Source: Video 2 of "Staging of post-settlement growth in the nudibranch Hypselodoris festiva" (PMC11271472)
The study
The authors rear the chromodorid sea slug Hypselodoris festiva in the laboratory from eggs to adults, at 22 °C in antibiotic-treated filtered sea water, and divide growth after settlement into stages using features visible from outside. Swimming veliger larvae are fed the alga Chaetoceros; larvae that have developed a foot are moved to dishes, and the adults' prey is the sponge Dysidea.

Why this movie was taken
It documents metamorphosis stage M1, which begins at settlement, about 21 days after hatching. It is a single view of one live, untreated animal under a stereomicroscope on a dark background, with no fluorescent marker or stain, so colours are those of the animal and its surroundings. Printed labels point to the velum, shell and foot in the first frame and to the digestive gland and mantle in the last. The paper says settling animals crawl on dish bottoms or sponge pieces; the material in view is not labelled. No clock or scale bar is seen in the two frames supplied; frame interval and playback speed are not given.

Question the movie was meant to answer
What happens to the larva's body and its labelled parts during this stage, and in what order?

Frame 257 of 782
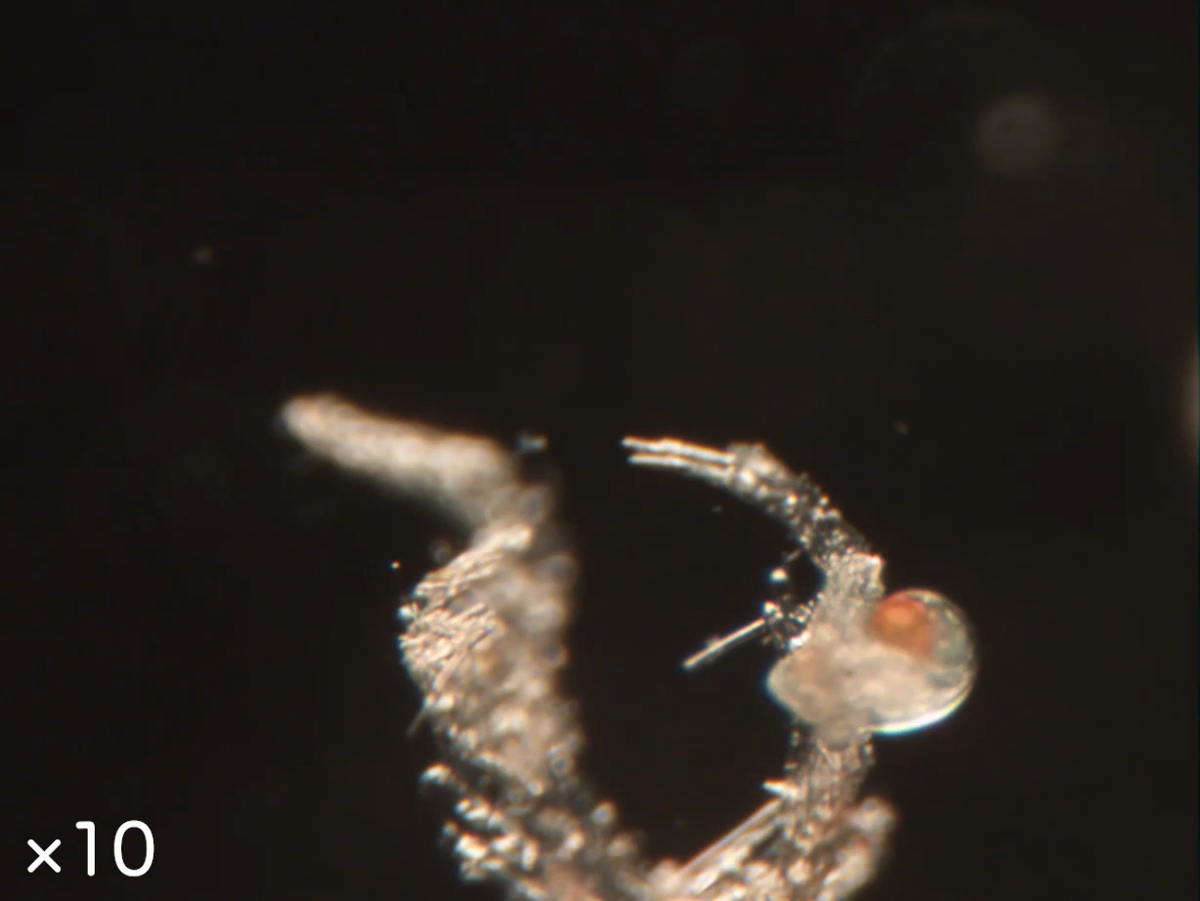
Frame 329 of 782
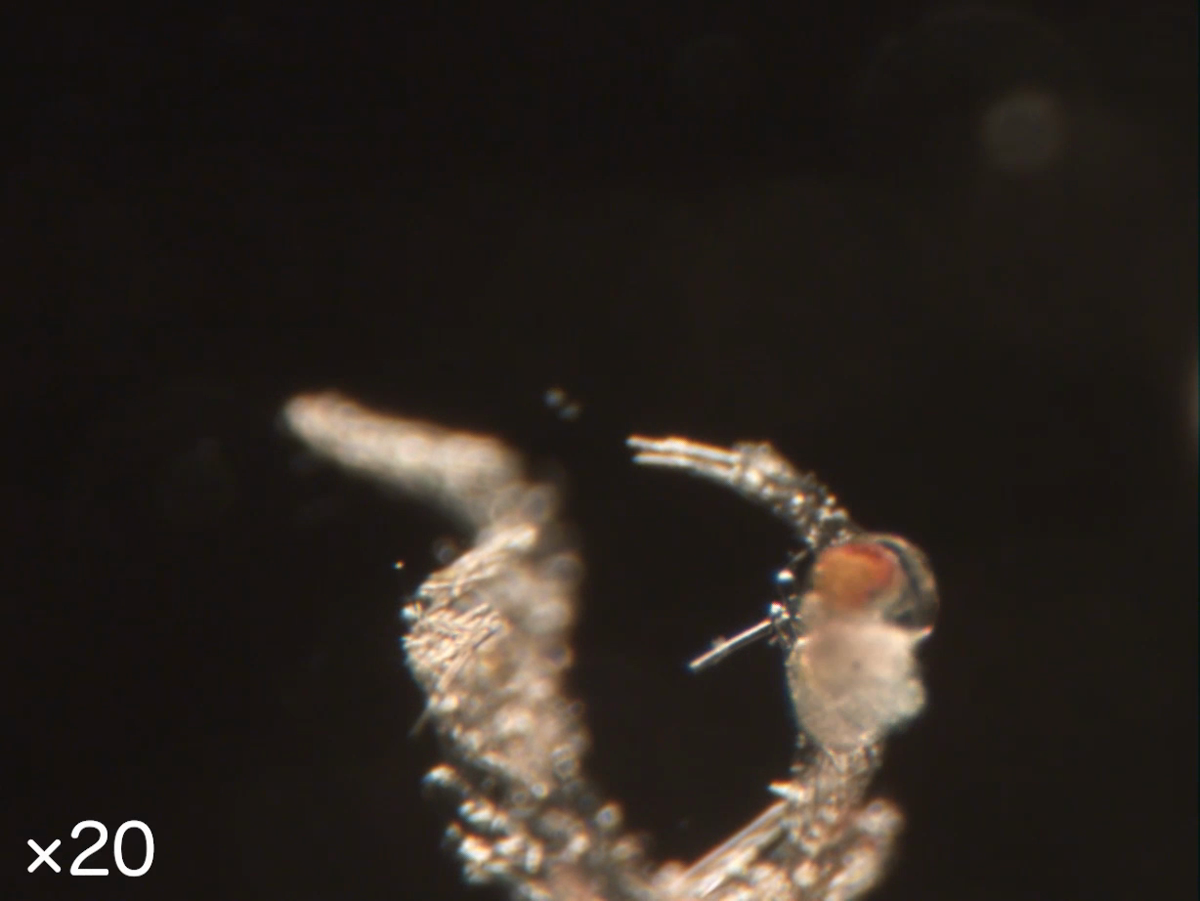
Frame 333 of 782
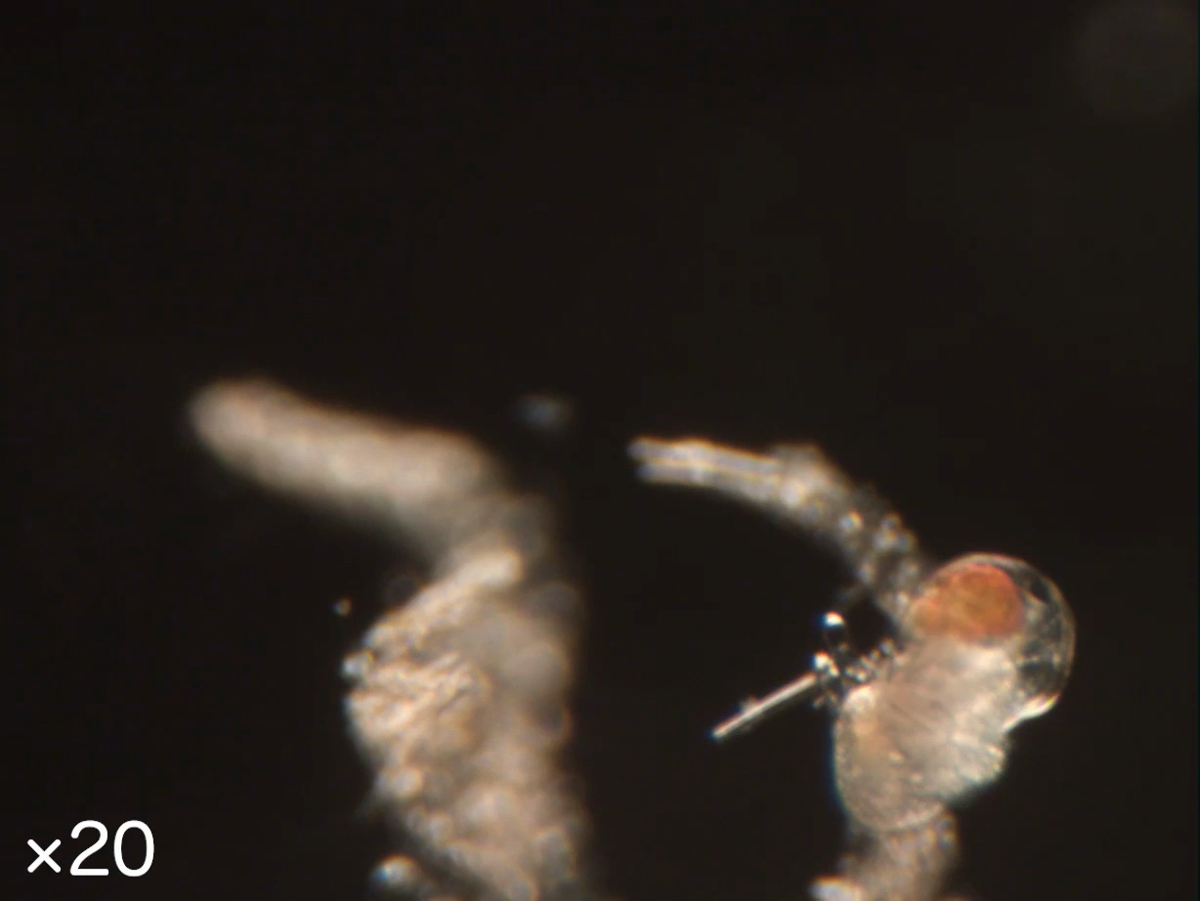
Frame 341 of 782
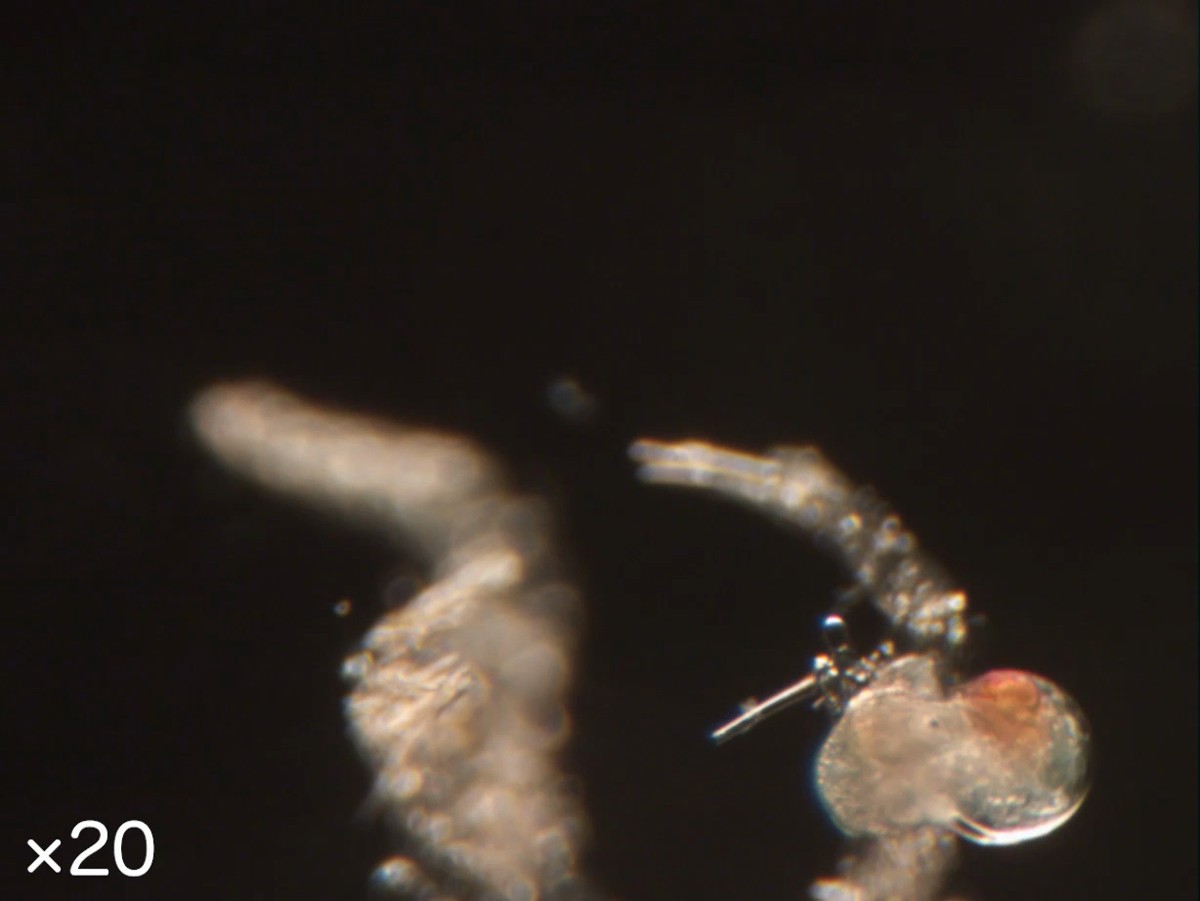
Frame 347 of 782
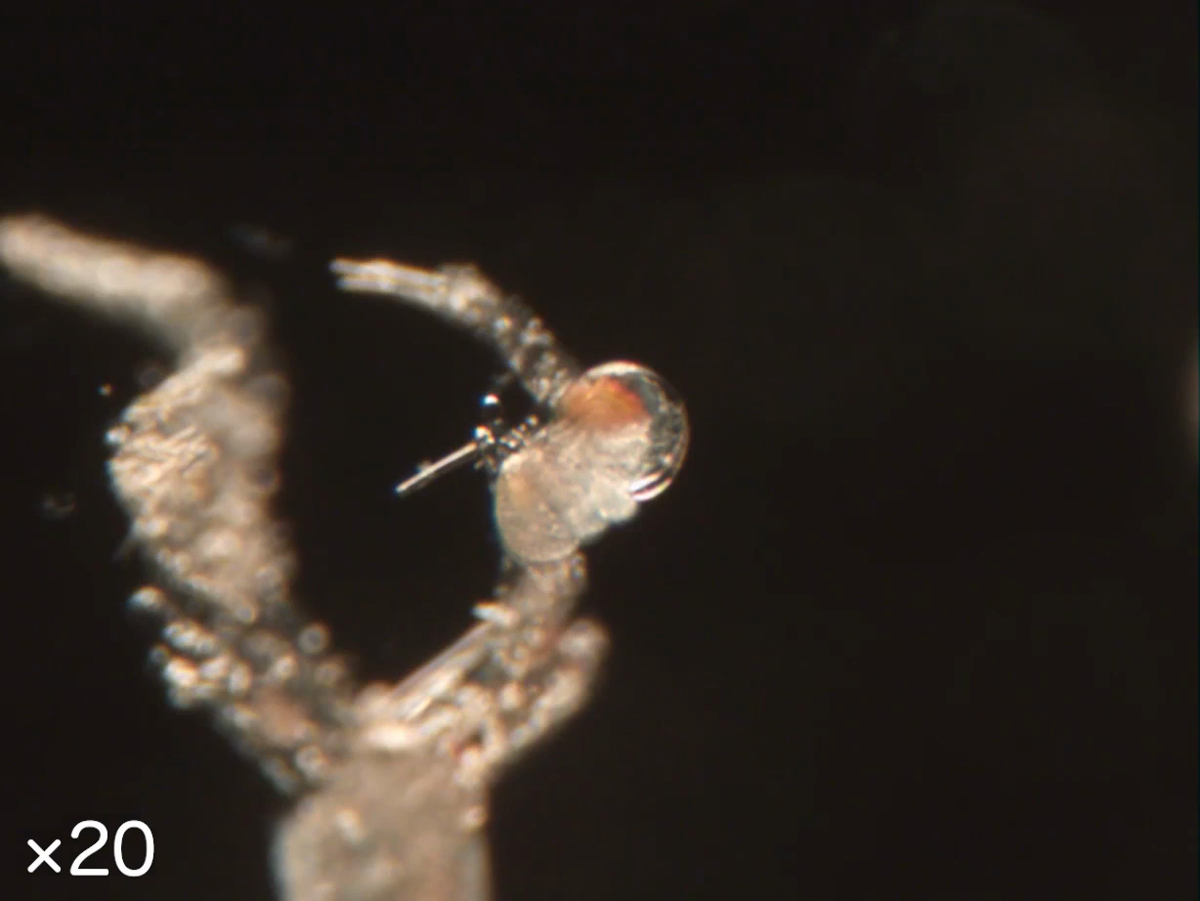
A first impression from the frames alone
Shed, probably velar clumps stay near the strand tip instead of dispersing. Frames show: one or more small clumps lie a short way off the strand tip at 257, 275, 296, 317, 329, 333, 341, 349, 401, 443 and 481. Their offset from the tip stays similar across several view changes and across ×10, ×5, ×20 and ×50 playback. Pieces shed around 273-281 drift toward the same place. Early pieces (105-199) instead drifted and circulated freely. The notes treat the pieces as drifting and do not explain this persistence. Inference: the clumps may be caught on mucus left by the foot at the larva's first perch, be held in an eddy, or circle under their own ciliary beat. Mucus would matter because the same secretion could anchor the foot during shell release.

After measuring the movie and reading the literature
Shed larval scraps hang beside an abandoned perch
While one young sea slug changes into its adult form, a two-part scrap, probably from its discarded swimming organ, rocks in one spot beside its first perch while two other scraps drift past, as if something unseen were holding it.

When this sea slug larva metamorphoses it throws off its swimming organ, the velum, as small ciliated pieces. The paper says the velar cilia 'detached and scattered'. The first reader noticed that something stayed behind. That is correct, for one object in one animal.

I discarded the frozen caption frames, corrected zoom and shifts by matching the right strand's tip, and tracked the object. It is a two-lobed dumbbell, found in 73 of 73 decoded live frames tested between 253 and 481, four of them blurred together with a passing piece. From about frame 267 it hovers left of and above the tip. Earlier it lay, in projection, on the neighbouring strand, so the offset was not constant throughout. Its displacement levels off near 20 px in both slow stretches. It was absent in 211-225, so it is not a fixed fibre.

The movie holds its own control. Two pieces released near 277-283 were tracked through the same gap and neither stayed: 223 px against 6 px net for the dumbbell, and 213 against 18. The first overlapped it and went on. The dumbbell rocks rather than tumbles and keeps its place through dish, zoom and focus changes. Being snagged on something flexible is the best reading, at about 65%. Trapping by flow (15%) remains because depth is unknown, and holding itself by ciliary beat (10%) cannot be tested at this frame sampling. Early pieces also lingered by the shell for a while, too briefly to compare.

Where and by what it is held is not shown. I tested whether its track is an arc about the abandoned perch. The first fit suggested so, but the fitted centre moves widely between subsets and bootstrap samples, so the test does not locate an anchor. No thread is visible, though bare mucus probably would not be. Foot mucus is therefore a guess, about 20%, and the proposal that it anchors the foot during shell release is untested. Velar origin is inferred from resemblance: arrival fell in a x50 stretch.

The text, Fig. 1 and the supplements do not report it, and the two other movies opened show no shedding. The nearest paper opened, PMC8118285, describes mucus tethering of tubeworm larvae before cilia loss, and foot mucus with velar cell shedding in Phestilla given a bacterial extract. What is left as new is one scrap that did not scatter, a small qualification of the paper's wording. Beads or a mucus stain added after the larva leaves its perch would decide the cause.

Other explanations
1. Held by flow alone (eddy or stagnation point), about 15%. For: pieces follow a curved path round the gap; the mean position shifts slowly, as a trapped particle's might. Against: 2 of 2 tracked pieces pass on and the pair rocks rather than tumbles; they may have been at another depth. 
2. Own ciliary beat holding it near a surface, about 10%. For: shed velar cells bear cilia. Against: stable place through dish moves; beating cannot be resolved.
3. Captured material not from the larva (dirt, protist), about 8%. For: release not seen. Against: absent in 211-225, so not a fixed part of the strand; resembles the shed pieces.
4. Different pieces by chance, or camera artefact, about 2%. Against: same two-lobed form through densely sampled stretches; follows the specimen, not the sensor. Identity across the cuts at 347-349 and the frozen stills is inferred.

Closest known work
Nearest, PMC8118285 (passages opened): Hydroides elegans larvae tether themselves by a mucus strand and then shed prototroch cilia; larvae of the nudibranch Phestilla sibogae given a bacterial extract secrete foot mucus and shed multiciliated velar cells, without metamorphosing. Same: mucus and shed ciliated cells, including in a nudibranch. Differs: there the strand holds the larva. Left as new: one shed scrap staying beside a perch during normal metamorphosis, holder unidentified.
PMC6193008 (passages opened): oyster pediveligers leave fibrous foot adhesive; no held debris.
PMC2822759 (passages opened): Aeolidiella velum resorption and shell casting; no held debris.
PMC5040398 and PMC4266853: abstracts only, general background.

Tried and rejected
Anchor location by arc fit: looked like the perch at first, failed subset and bootstrap checks; withdrawn. Frozen frames: found and excluded. Lens or camera spot: rejected, object follows the specimen. Pre-existing fibre: rejected by 211-225. Thread search at 4x gain: none seen; bare mucus would probably be invisible, so uninformative. Defocus as a depth cue: ambiguous. Tracking failure as the cause of confinement: rejected, the same detection finds moving pieces. Early pieces as a contrast: too short at x1 to count. Other movies: no shedding.

